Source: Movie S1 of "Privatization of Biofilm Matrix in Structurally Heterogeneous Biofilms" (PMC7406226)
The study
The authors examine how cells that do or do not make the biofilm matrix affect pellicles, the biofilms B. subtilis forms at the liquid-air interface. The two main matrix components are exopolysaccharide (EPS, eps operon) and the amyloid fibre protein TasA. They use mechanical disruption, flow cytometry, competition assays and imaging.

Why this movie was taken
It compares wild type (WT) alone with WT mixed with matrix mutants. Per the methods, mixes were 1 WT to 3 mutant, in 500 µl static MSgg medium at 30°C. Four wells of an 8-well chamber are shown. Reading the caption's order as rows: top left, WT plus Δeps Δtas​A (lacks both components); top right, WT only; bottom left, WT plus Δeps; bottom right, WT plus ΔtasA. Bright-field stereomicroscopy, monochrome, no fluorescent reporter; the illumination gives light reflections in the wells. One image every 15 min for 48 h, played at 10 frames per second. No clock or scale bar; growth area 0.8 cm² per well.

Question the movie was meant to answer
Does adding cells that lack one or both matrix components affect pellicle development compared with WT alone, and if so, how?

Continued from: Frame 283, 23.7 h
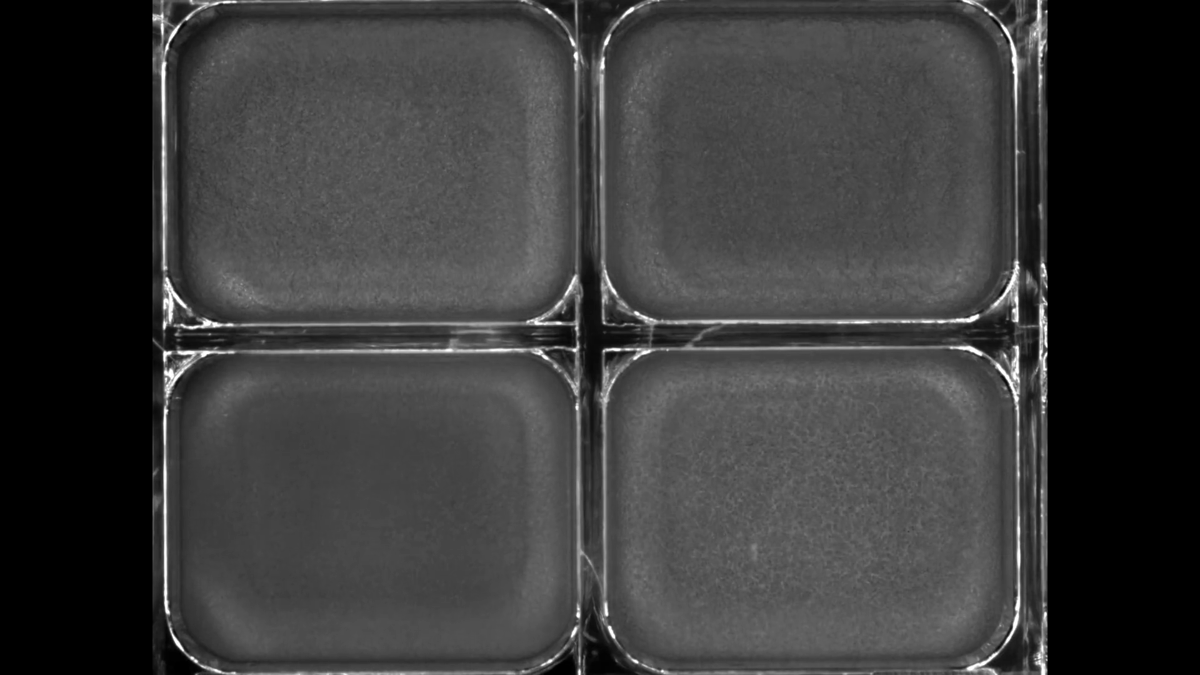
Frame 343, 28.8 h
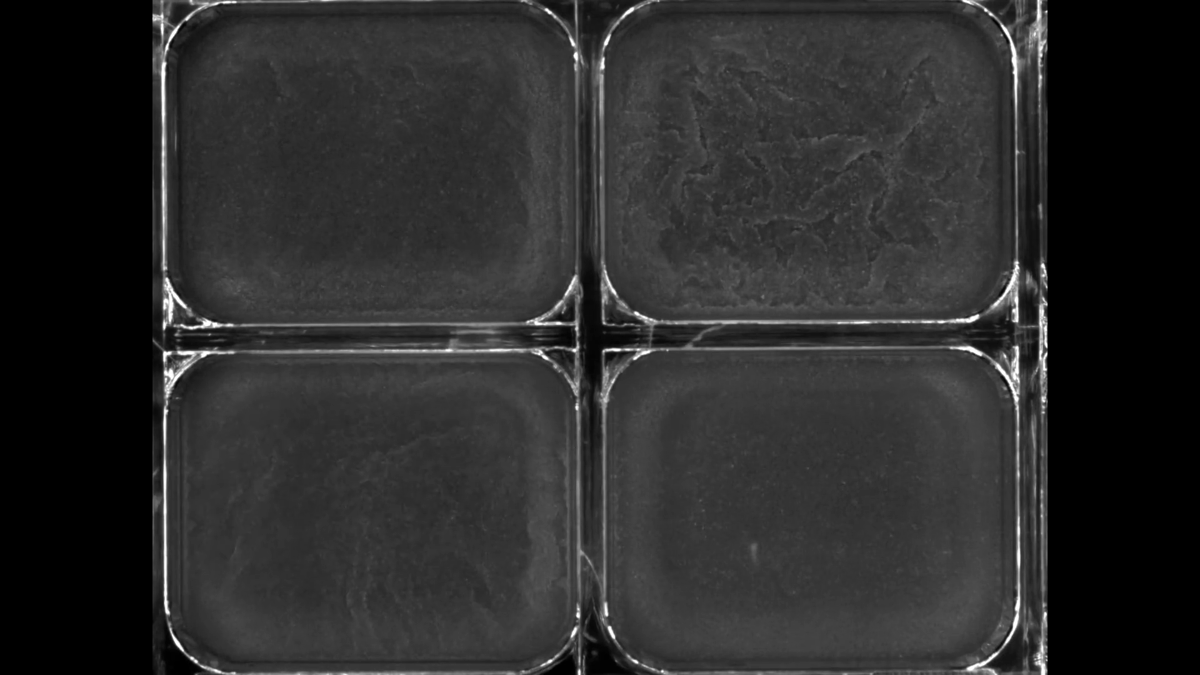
The WT pellicle is now a cohesive sheet that buckles as it grows, the first clear evidence of mechanical binding. Faint folds appear in WT alone at about 25.4-26.3 h, join into a branching network by 27.1 h, and then deepen. Confined growth probably compresses a film stiffened by EPS and TasA until it bends out of plane; in other *B. subtilis* biofilms, local cell death helps position wrinkles.

All three mixes lag. WT plus Δeps gains shallow, curved folds from about 27.1 h, while WT plus Δeps ΔtasA, despite its early surface coverage, has only slight creases near its margins by 28.8 h. Fewer producers probably mean less shared matrix and a softer film, though lower growth stress would also delay folding.

WT plus ΔtasA stays unfolded. Its thread network fades by about 26.3 h, so the threads were more likely transient seams than lasting TasA-bound ties. The 18.7 h grain, which faded before these folds formed, was probably not early wrinkling.

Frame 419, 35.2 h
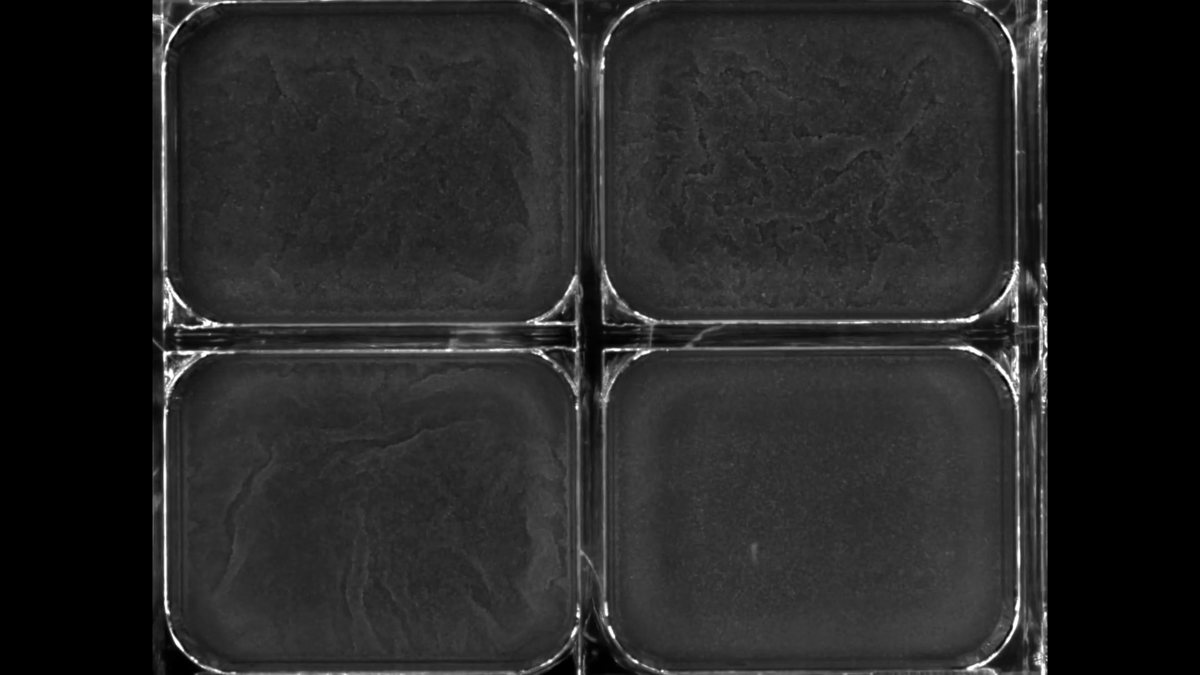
The mixed pellicles are now catching up mechanically while the WT sheet has largely settled. In WT alone, the folds are strongest at about 30-31 h, then keep their positions and junctions while losing about a fifth of their contrast. Growth-driven compression has probably slowed, perhaps as nutrients run low, in a film whose matrix holds its shape.

Both folding mixes deepen together, mostly before about 32-33 h, two to three hours behind WT. WT plus Δeps turns its faint curves into long, widely spaced folds. On a floating elastic sheet, wider spacing can mean greater bending stiffness, so this film need not be softer, as I suggested at 28.8 h; smoother, more even growth could also do it. WT plus Δeps ΔtasA extends its marginal creases inward as short branches, clear across the centre by about 31 h and resembling a shallower WT network.

WT plus ΔtasA becomes slightly grainier but still has no folds. In pure cultures, pellicles without TasA are thin and weak (PMC9005697), but TasA dilution alone cannot explain this, because the double-mutant mix had the same starting fraction of TasA producers and folds. Altered EPS-to-TasA balance, competition or well-to-well variation remain possible.

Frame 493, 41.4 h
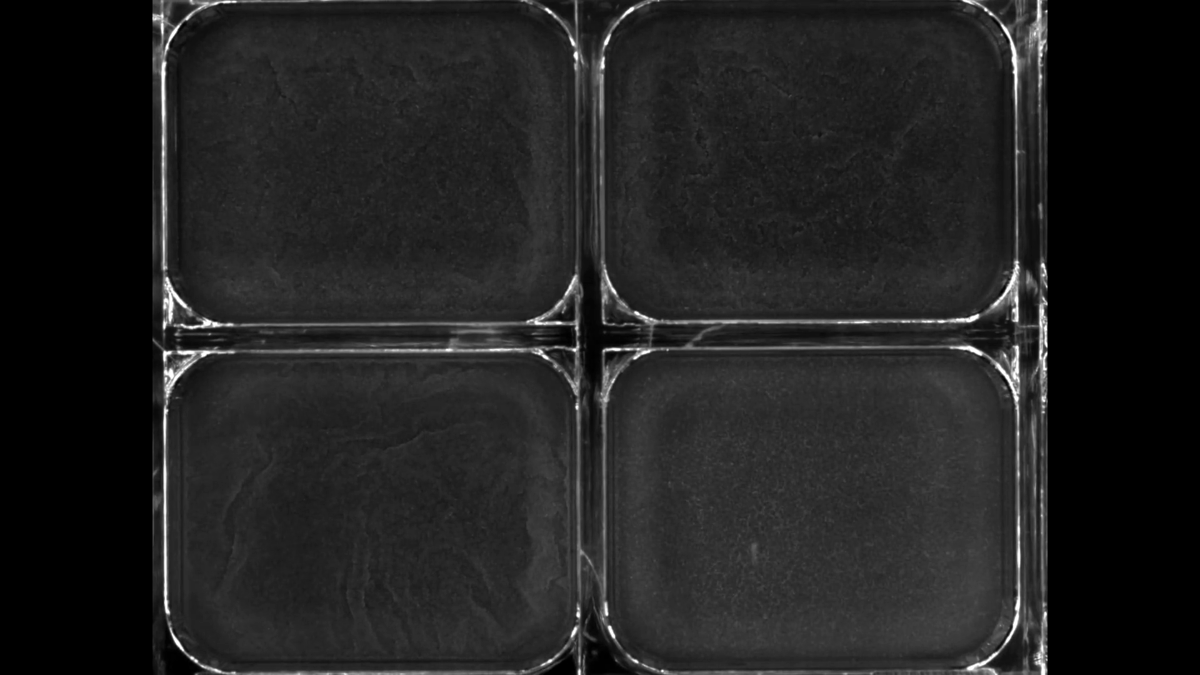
The WT pellicle is probably relaxing and ageing, with little new growth to push it out of plane. The flattening already under way at 35.2 h continues without the folds moving, and by 41.4 h their contrast, allowing for the darker film, is about half its peak, leaving mainly the deepest junctions faintly visible. Declining growth, stress relaxation in the matrix or cell lysis could lower the compression; sporulation is common at this age but cannot be seen here. The shallow creases in WT plus Δeps ΔtasA and the long folds in WT plus Δeps keep most of their contrast, each losing only about a seventh. The mixes folded later and relax later, and all three sheets remain cohesive.

WT plus ΔtasA does the opposite: its grain sharpens steadily through the interval, and short, pale ridges link into a fine mesh, recognisable by about 37 h and clearest off-centre by 41.4 h. This is probably late, short-wavelength buckling of a thinner or more flexible film, although drying or shrinkage could produce a similar mesh. Its earlier lack of folds therefore probably reflected a delay, at least in part, but its buckling pattern still differs from WT.

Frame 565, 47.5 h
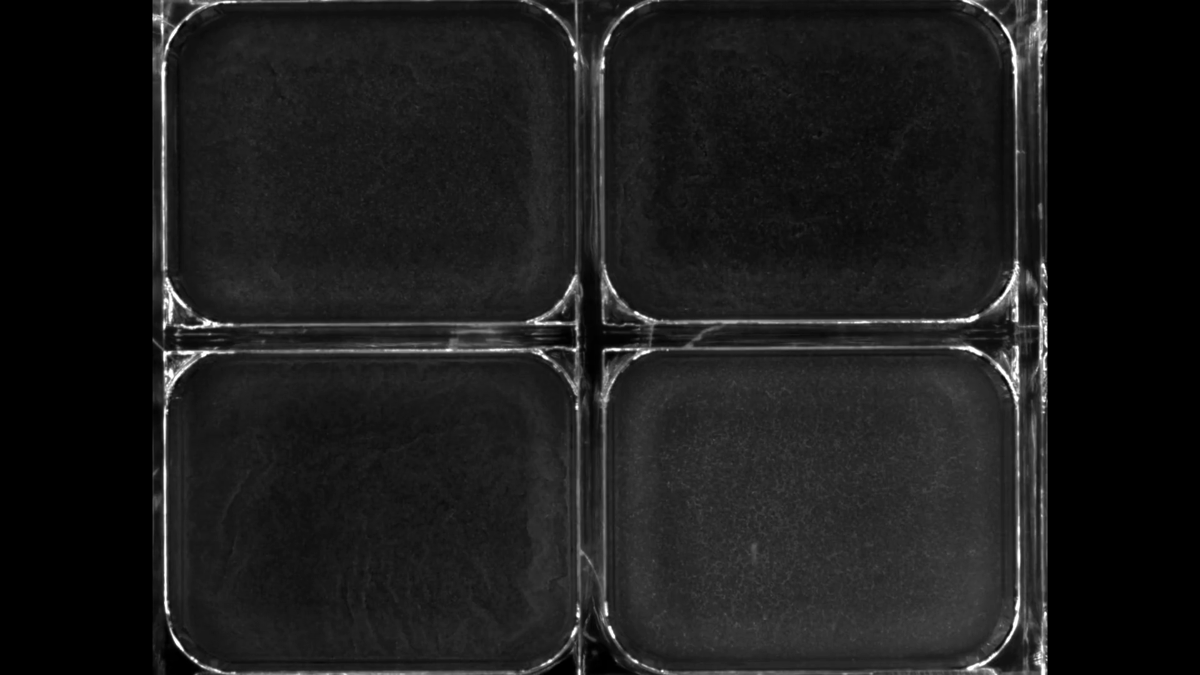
The three older pellicles are probably in late stationary phase, no longer growing fast enough to maintain compression, yet still bound by matrix. In WT alone, the remaining fold traces now dim only in step with the film itself, so the sheet has probably finished relaxing. The creases in WT plus Δeps ΔtasA and the long folds in WT plus Δeps are still flattening in place. No sheet shows tearing or gaps.

These three wells darken by roughly a fifth to two fifths while WT plus ΔtasA loses less than a tenth, so dimming illumination is an unlikely cause. A thicker film or late pigment could absorb more light. Other *B. subtilis* pellicles turn from white to yellow-brown with age (PMC9005697), but pigment is only a guess here.

The cells in WT plus ΔtasA still hold the fine mesh, which strengthens across the well while staying clearest in its off-centre patch, and gains no long folds. Its slow strengthening fits continued late buckling, though shrinkage remains possible.

Overall, a three-quarters mutant inoculum still allows full pellicles. Differences lie in timing and folding, most strongly with ΔtasA, but each rests on one well.

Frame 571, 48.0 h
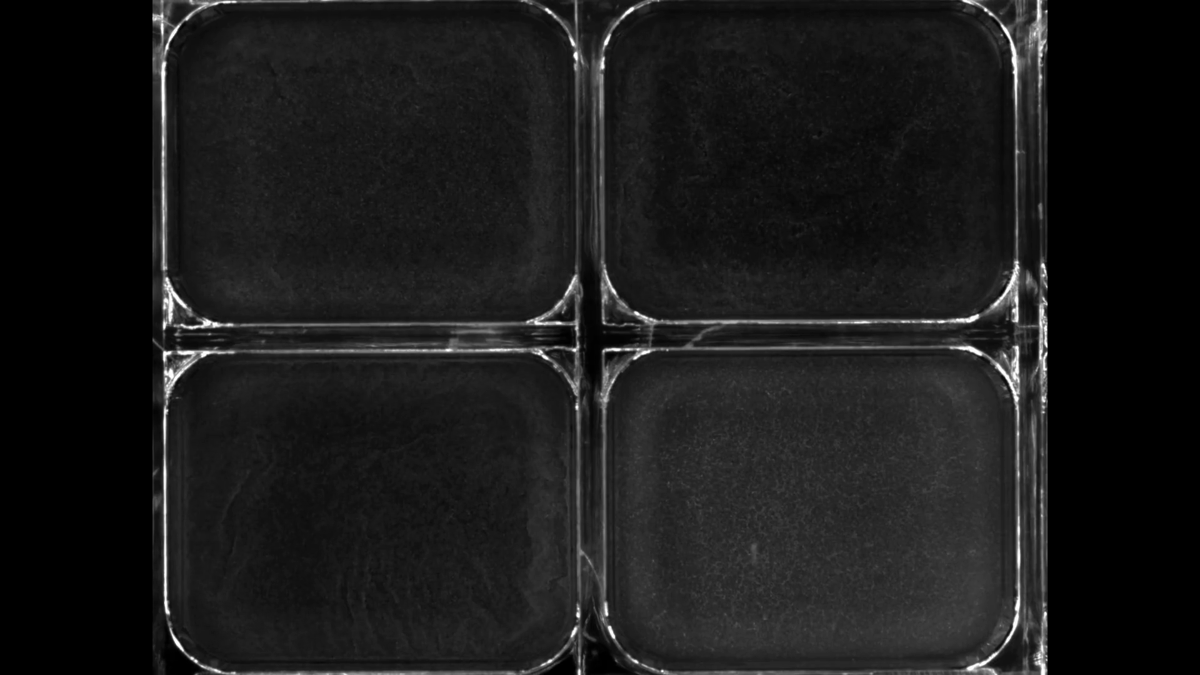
The four pellicles do not change visibly over this last half hour, so any remaining growth, matrix relaxation or lysis is too slow to reshape them on this timescale. The faint creases in WT alone and WT plus Δeps ΔtasA, the weak long folds in WT plus Δeps and the fine mesh in WT plus ΔtasA all stay in place, without tears, gaps or detachment from the walls. The films therefore remain intact as they age, though only a mechanical test could compare their strength.

The movie ends with continuous pellicles in every mix, so WT starting as one quarter of the cells is enough for coverage, probably because its secreted EPS and TasA are shared. Mutants mainly alter when and how the sheet folds, most clearly in WT plus ΔtasA. Bright field cannot show whether the mutants persisted within the sheets or WT cells overgrew them or raised their matrix expression; flow cytometry and competition assays could address that.

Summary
*Bacillus subtilis* cells multiply in still medium, colonise the oxygen-rich air interface and, as known from other work, bind themselves there with secreted EPS and TasA. Here, a fixed grain, probably settled cells, brightened on the well floors over the first 6 h. The cells then clouded the medium from about 6-10 h, in moving patterns that probably reflect swimming or convection. From about 11.6-14 h they roughened the mirror-like liquid surface, and by 20.0 h a matte layer covered all four wells. WT plus Δeps ΔtasA kept pace with WT alone, while WT plus ΔtasA was slowest.

Mechanical behaviour then diverged. The WT sheet folded from about 25-26 h into a branching network, probably because confined growth compressed a matrix-stiffened film. WT plus Δeps formed long, widely spaced folds and the double-mutant mix formed shallower, branching creases; both deepened from about 28 h to 32-33 h. WT plus ΔtasA stayed unfolded while its grain slowly sharpened, and a fine mesh was recognisable by about 37 h and clear by 41 h. The other films darkened and their folds flattened in place by 48.0 h, probably as growth slowed. None visibly tore.

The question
Partly answered. Adding a three-quarters majority of matrix mutants did not prevent a continuous pellicle: all wells were covered by 20.0 h and remained so at 48.0 h. Development did differ. The 14.1 h and 20.0 h frames show delayed coverage in WT plus ΔtasA, and the 35.2 h frame shows WT's branching folds, fewer long folds with Δeps, shallower creases with Δeps ΔtasA and none with ΔtasA. Shared WT matrix is the likely reason that the mixes succeed, as WT is known to complement matrix mutants that cannot form a pellicle alone (PMC9499035), but it is not shown here. With one well per condition, identities read from caption order, and no mutant-only or diluted-WT controls, genotype effects, strain persistence and strength remain unproven.

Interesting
1. WT plus ΔtasA lagged behind WT plus Δeps ΔtasA, although both began with the same fraction of TasA producers. In pure cultures the ΔtasA and double-mutant pellicles are similarly thin (PMC9005697), so loss of TasA alone does not predict this gap. EPS-making partners may unbalance the EPS-to-TasA ratio or compete better with WT. Confidence is low to moderate. Replicate wells with labelled strains, varied ratios, and EPS and TasA measurements would test this.

2. Fold pattern varied with partner: a branching network in WT, long folds with Δeps, a fine late mesh with ΔtasA. Matrix composition may set film thickness, stiffness or growth stress. I am fairly confident of the patterns, but not of the cause. Thickness profiles, rheology and fold-spacing measurements across replicates would separate these.

3. Folds flattened without moving, in the order they formed: WT from about 31-32 h, losing half their contrast by 41 h and then levelling off, and the two folding mixes from about 36 h, losing a third by 47.5 h. Over the last hours these three films darkened strongly and WT plus ΔtasA hardly at all. Growth arrest with matrix relaxation or lysis could flatten folds, and pigment or thickening could darken the film; the ΔtasA mix may simply be developmentally younger. Confidence is moderate for the timing, low for the mechanism. Viability staining, spore counts, absorbance spectra and nutrient addition would help.

